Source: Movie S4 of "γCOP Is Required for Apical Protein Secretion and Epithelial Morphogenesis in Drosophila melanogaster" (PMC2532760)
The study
The authors made loss-of-function mutations in γCOP, which encodes a subunit of the COPI coat of transport vesicles, and examined how embryos lacking zygotic γCOP develop, with emphasis on the tracheal system, a network of epithelial tubes. They filmed mutant embryos alone or with transgenes added back.

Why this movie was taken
It shows one live embryo homozygous for the null allele γCOP10 that also expresses pio in tracheal cells through btl-Gal4/UAS. Pio is a Zona Pellucida-domain protein secreted into the tracheal lumen. The tracheal cells express αCat-GFP (αCatenin fused to GFP), shown in greyscale; the paper does not identify the other bright signal in this movie. Single panel, anterior left, dorsal up. Each frame is a flat projection of a confocal Z stack (1 µm steps), one every 2 min, 141 frames. No clock or scale bar is visible in the first and last frames. The file carries no label; it was matched by caption and file order.

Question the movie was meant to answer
How do the tracheal tubes and the embryo's dorsal side develop over time in a γCOP10 embryo supplied with extra Pio in its tracheal cells?

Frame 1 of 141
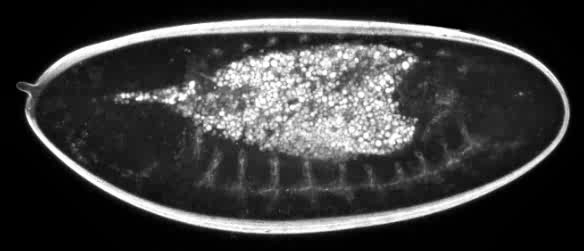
The movie follows one living Drosophila embryo as its tracheal epithelium builds a tube network. Segmental clusters of tracheal cells migrate, send out branches and fuse with their neighbours; αCat-GFP, an adherens junction component, outlines these cells. In normal embryos they also secrete proteins into the lumen, including Pio, which helps organise the luminal matrix that keeps branches continuous as cells rearrange. This embryo makes no γCOP of its own. COPI vesicles recycle proteins from Golgi to ER and keep secretion running, so maternal γCOP probably carried it this far and should now be running down. Adding Pio in tracheal cells tests whether a larger supply of this cargo can offset that failure. Dorsal closure, when lateral epidermis covers the amnioserosa, can be followed too.

Branching is already under way and secretion's later demands lie ahead. About ten segmentally repeated branches rise from a thin, largely continuous longitudinal tract, probably dorsal or lateral trunk, and evenly spaced spots along the opposite edge are probably the other side's tracheae, making the view dorsolateral. The bright granular mass is probably autofluorescent yolk. It is still broad, undivided and dorsally placed, which suggests roughly stage 13–14, before midgut constriction. The epidermis is unlabelled, so closure can only be inferred.

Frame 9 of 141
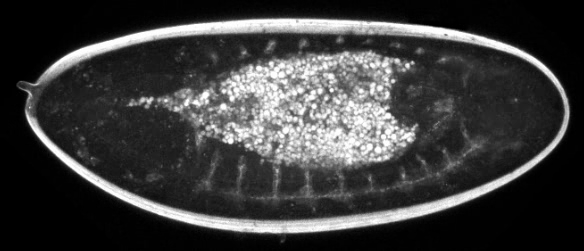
The embryo rolls slightly inside its vitelline membrane while the tracheal network holds its pattern. The yolk, the near-side trunk and the row of tracheal spots on the other side all shift the same way, and more of that far side comes into view, including faint branches near the posterior. The brighter far-side spots therefore need not mean new outgrowth or more αCat-GFP.

On the near side, the dorsally directed branches stay attached to the longitudinal tract. They look narrower and crisper than at the start, but the opening frame is softer than those right after it, so this does not show dorsal branch cells intercalating into a thinner tube, the rearrangement Pio normally supports. The yolk hides the tips. No branch visibly breaks.

The yolk's anterior tail draws back toward the main mass as its granules shuffle, probably because the midgut is closing around it and yolk-sac contractions stir it. No constriction divides it yet, so these 16 minutes show movement continuing without a clear tracheal defect.

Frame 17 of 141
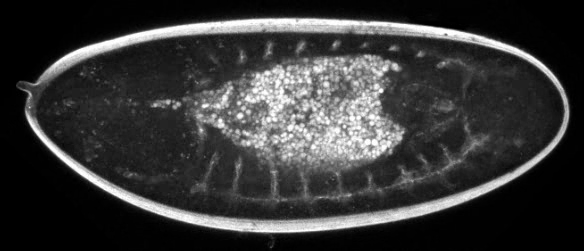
The yolk packs into a smaller space, probably as the midgut walls close around it and the dorsal side narrows. Its anterior tail keeps retracting and thins to a nearly detached string, while its posterior lobes draw forward. The retraction is gradual, which suggests sustained tissue movement more than a single yolk-sac contraction. The yolk margin beside the near-side branches also turns hazy, perhaps because tissue is spreading over it or it is sinking deeper.

The withdrawing yolk exposes several dorsal branch tips that were partly hidden. They remain slender and attached to the trunk, but don't clearly advance toward the midline, so the thinning suggested earlier isn't yet matched by measurable elongation.

The far-side spots now look like short branches, and both tracheal rows flank the yolk, so the view is closer to dorsal than I first described. Continued rolling can explain this without outgrowth. No tracheal break appears, which can't yet separate Pio rescue from remaining maternal γCOP.

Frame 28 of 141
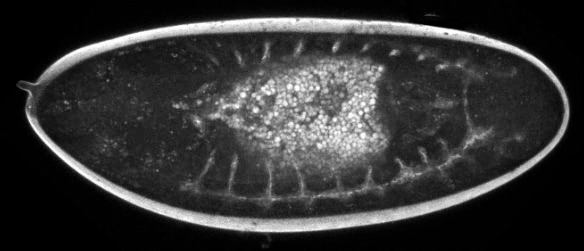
The last dorsal branches probably meet across the midline at the tail end, well before any others: a thin strand that still had a gap at frame 17 becomes continuous by about frame 21 and stays so. It is faint, so better visibility could contribute, but it fits an early anastomosis of the tenth pair.

The midgut and dorsal tissues keep compacting the yolk. Its anterior string draws back and breaks into loose strands, while its posterior lobes retract until the notch between them is nearly gone, so the yolk is being moulded from both ends. A persistent dim patch and narrow clefts open among the granules. They could be folds pressed in by surrounding tissue, but none crosses the yolk as a midgut constriction would. Its hazy lateral margin suggests further sinking or covering.

The near-side trunk and dorsal branches remain joined, but branch length hardly changes, so intercalation still isn't demonstrated. Far-side branches look slightly longer, which rolling could explain. The two tracheal rows don't clearly converge, so closure over the middle remains unproven. Tracheal integrity persists, consistent with maternal γCOP, added Pio, or both.

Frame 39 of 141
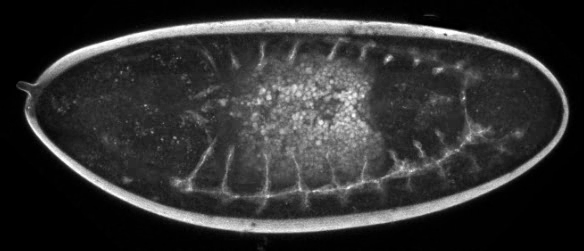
The dorsal branches begin to elongate. Near-side tips reach farther over the yolk, somewhat more than their trunk shifts toward the midline, the first modest sign of growth, probably by migrating tips and intercalating stalk cells, although the fading yolk also reveals tips better. Far-side branches lengthen slightly, and both rows stay unbroken.

The yolk sinks or becomes enclosed and covered. It dims at its lateral margins first, faster in the second half of the interval, leaving a brighter central band. Two epidermal sheets narrowing the amnioserosa could produce this, but so could midgut walls closing over the yolk or the yolk dropping deeper. In companion movies of this mutant whose dorsal closure is reported incomplete, the yolk later fades in much the same way, so fading alone is not evidence of closure. Other work finds that γCOP mutants fail to complete it (PMC2276865), and Pio supplied only to tracheal cells would not be expected to correct that.

The yolk's anterior granules withdraw but smooth paired streaks remain, so some of the strands I earlier assigned to yolk are probably another tissue, perhaps anterior tracheal branches.

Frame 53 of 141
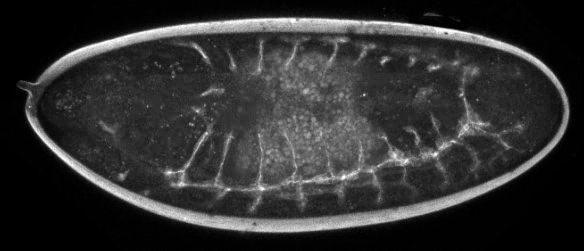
The dorsal branches lengthen while the yolk disappears from the midline. The bright central band shrinks by about two thirds, most quickly early in the interval, and then a darker groove opens lengthwise between two hazy yolk lobes. A midgut constriction would cut across, so the groove may reflect midline tissue such as compacting amnioserosa or aligning heart cells, or the midgut's own shape. No epidermal edge is visible, and yolk also fades in mutants that stay open dorsally, so closure cannot be read from it.

Several near-side dorsal branches extend about a quarter beyond their trunk's dorsal shift, and opposing tips draw closer. This strengthens the case for intercalation pulling out thin tubes. One mid-body branch lags: its distal stalk fades and the visible part shortens as its neighbours grow. It may be breaking or retracting, the failure Pio normally helps prevent, or its tip may have left the imaged depth.

Ventral-side branches also spread more clearly, especially posteriorly, though some of that could be slight rolling. The trunk stays continuous. The anterior streaks now sharpen beside the first near-side branch, supporting their tracheal identity.

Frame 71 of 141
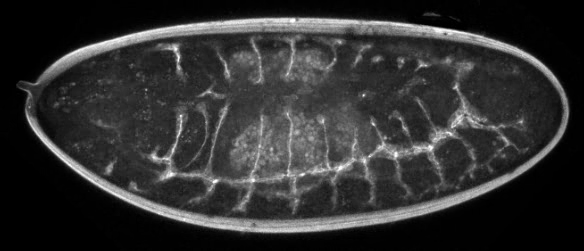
Tracheal dorsal branches on both sides are now growing toward the dorsal midline. The clearest near-side and far-side stalks each lengthen by roughly a third, and the gap between the best-aligned opposing tips shrinks by about half or more. Rolling alone wouldn't extend both rows, so tip migration with stalk intercalation is the better explanation. Most tips have not met. The mid-body branch I suspected of breaking reappears at full length, so loss of imaging depth probably explained its fading.

The midline groove widens into a dark band splitting the yolk lengthwise. Dorsal tissue covering it, or the midgut drawing its contents down and apart, would both do this. A notch in the far-side lobe might begin a midgut constriction, but has no clear near-side match.

The first branches on both sides swing anteriorly, perhaps carried by head involution. The near-side one separates from an anterior streak, now seen as a club-ended cell or cluster whose long, thin process curves back toward the anterior trunk. A similar club lies on the other side, so this is probably a paired fine tracheal branch, either extending or coming into depth.

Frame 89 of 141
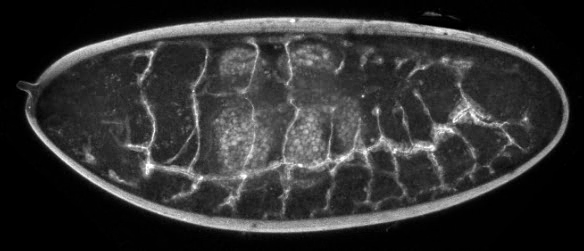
The dorsal branches now reach across the midline and probably begin anastomosis. Opposing stalks become continuous in the second and third anterior pairs at nearly the same time, about two thirds of an hour's worth of growth short of completion elsewhere: the first and fourth pairs have only a faint residual gap at the end. Paired bright αCat-GFP spots at the second pair's meeting point fit fusion cells assembling new adherens junctions, as in normal embryos. The fifth to ninth near-side branches still end in isolated tips, so progress is uneven. αCat-GFP shows joined cells, not an open lumen. No contacted branch breaks, whereas in the companion movie of an unrescued mutant a dorsal branch has already snapped; this fits Pio rescue but compares single embryos.

The yolk splits crosswise into chambers with matching gaps on both sides, so the far-side notch I had doubted was probably an early midgut constriction.

The second branch sweeps anteriorly over the club-ended cell with the curved process, so their apparent merger may be overlap. A midline cell's process lengthens toward the third pair's contact, perhaps as a fine tracheal extension.

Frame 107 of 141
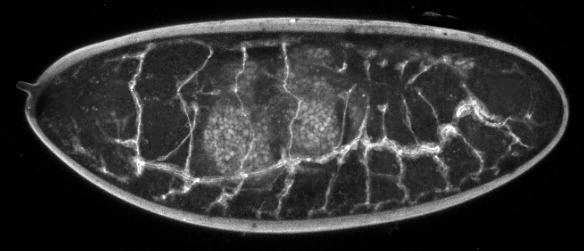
The posterior trunk begins to come apart while the joined dorsal branches hold. Between its ninth and tenth segments the near-side trunk narrows, and its αCat-GFP falls from about half to about a quarter of the neighbouring trunk's level, leaving a thin link between two thick, rounded ends. Trunks in companion embryos given γCOP back show no such gap, so this may be a failing fusion joint or a tube being pulled apart. Elsewhere the trunk shows clearer paired lines, and its posterior part thickens and bends; the lumen is unlabelled, so widening cannot be confirmed.

The first and fourth pairs of dorsal branches complete their contact, and the first becomes one nearly straight stalk. The second pair's meeting point is carried forward into a V, probably by anterior tissue movement, yet doesn't part. More posteriorly, two or so pairs narrow their gaps but most tips remain unmatched.

As the second branch moves, the club-ended cell emerges behind it, its process crossing obliquely, which supports overlap over fusion. The midline process shortens away from the third pair's contact, so that link was transient or only apparent.

Yolk now spans the midline in the middle midgut chamber, so the earlier lengthwise groove partly reflected gut shape.

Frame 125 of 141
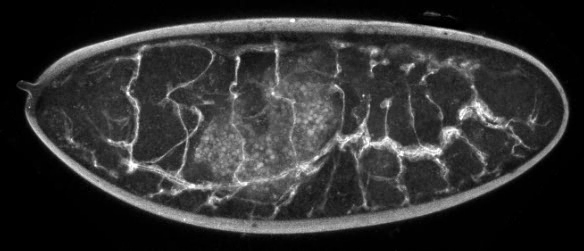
The midgut is now reshaping and carrying the tracheal tubes with it; the anterior anastomoses absorb the strain but the posterior trunk does not. The near-side gap between the yolk chambers stays dark at first, then fills with granules about a third to two thirds of the way through, leaving one mass curved around a dark patch at the midline. This probably reflects the gut beginning to loop, with its contents still able to shift, so the chambers I described were not permanently separated, at least in projection. Yolk also spreads beneath the near-side trunk, which bows into an arc and then turns sharply at the fifth dorsal branch. Farther back, the link between the ninth and tenth trunk segments fades to about a fifth of the trunk's level.

The four contacted pairs stay joined. The second pair's V sharpens, while the third pair develops a small hook at its contact, suggesting local slack. The fifth near-side tip bends forward and its gap to the opposing tip narrows, so it may fuse next. The eighth lengthens slightly, but the other posterior tips, including the club-ended seventh, remain unmatched. A companion mutant with γCOP restored only in tracheae, whose dorsal closure is reported incomplete, also keeps mid-to-posterior tips apart, so an open dorsal side may be what blocks them here.

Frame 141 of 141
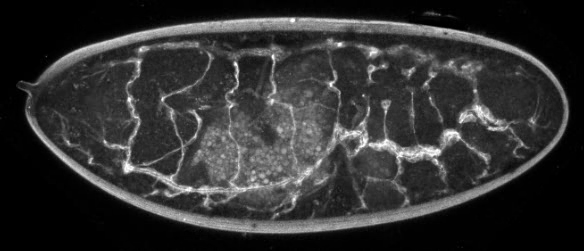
A fifth anterior pair of dorsal branches now joins across the midline, so the fusion I predicted does happen. The near-side tip meets its partner around the middle of these 32 minutes, and αCat-GFP then concentrates where the stalk becomes continuous, probably as fusion cells build a shared junction. The ninth pair's tips lie close but make no clear progress, and the sixth to eighth stay unmatched.

The near-side trunk is now nearly or fully interrupted between its ninth and tenth segments: the remaining thread falls to about a sixth of the trunk's αCat-GFP, between two thick rounded ends. Both ends are bright, so loss of depth is unlikely to explain it. The rest of the posterior trunk stays thick and contorted.

Fine processes near the fifth pair become clearer, perhaps terminal-cell extensions. The third pair's far stalk bows and recovers without breaking, suggesting a flexible tube pushed by neighbouring tissue. Yolk packs around a smaller, sharper dark patch, consistent with continued midgut reshaping, and the trunk's bend behind it tightens.

Dorsal branches therefore keep their continuity and anterior fusions hold, but trunk integrity is not fully maintained. Open lumens cannot be seen, and the unmatched posterior tips make completed dorsal closure doubtful.

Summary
Tracheal cells migrate, rearrange and fuse into a tube network, and secretion stocks the lumen with proteins such as Pio. This embryo makes no γCOP of its own, so maternal product, added Pio, or both sustain what we see. At the start, αCat-GFP already outlines a thin trunk with short dorsal branches beside a broad yolk mass. By about 54 minutes the yolk has compacted and the hindmost branches have probably met, but the other branches have barely lengthened. From 76 to 140 minutes the yolk fades and the dorsal branches elongate from both flanks, probably by tip migration and stalk intercalation. From about 154 minutes anterior pairs join across the midline, four by about 190 minutes, while constrictions divide the midgut yolk. The joined pairs withstand forward tissue movement. Meanwhile the near-side trunk thins between its ninth and tenth segments, and by 280 minutes only a faint thread remains. From about 225 minutes the yolk chambers merge in projection and the trunk bends. A fifth pair joins near 266 minutes; pairs six to nine remain apart.

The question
The movie answers this partly. Dorsal branches elongate (frames 39–71), four anterior pairs join by about frame 97, and five hold at frame 141. One branch that seemed to break by frame 53 was whole by frame 71. In the companion movie of a mutant without added Pio, dorsal branches snap and leave detached tips, so their continuity here fits a Pio rescue, though each condition is one embryo. Rescue is incomplete: the posterior trunk thins to a near-break (frames 97–141), unlike in companion embryos given γCOP back. Dorsally, closure is probably not completed. The yolk fades similarly in companion mutants whose closure is reported incomplete, so fading is no proof, and posterior branches never meet. γCOP mutants fail to close in other work (PMC2276865), and Pio was supplied only to tracheae. No epidermal edge or open lumen can be seen.

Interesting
1. Dorsal branch fusion is patchy: five anterior pairs and probably the tenth join, while six to nine remain apart (frame 141). A dorsal opening could hold the tips apart; a companion mutant with tracheal γCOP but incomplete closure also keeps mid-to-posterior tips apart. I am fairly sure of the pattern, less of the cause. Labelling the epidermal edge together with the fusion cells would test it.

2. The posterior trunk buckles and nearly separates between its ninth and tenth segments (frames 97–141). A weak fusion joint, poor luminal matrix or gut and body-wall forces could cause this. Trunks also become wavy when dorsal closure is delayed by other mutations (PMC13260368). The gap is clear; its cause is not. Luminal chitin and Pio staining, and restoring γCOP in the epidermis, would help distinguish these.

3. The yolk divides into midgut chambers, then becomes one mass around a dark midline patch (frames 113–141). Constrictions may fail in gut cells that received no extra Pio or γCOP, or looping may overlap the chambers. I am unsure. Visceral-muscle labelling in three dimensions, and restoring γCOP in the gut, would test this.

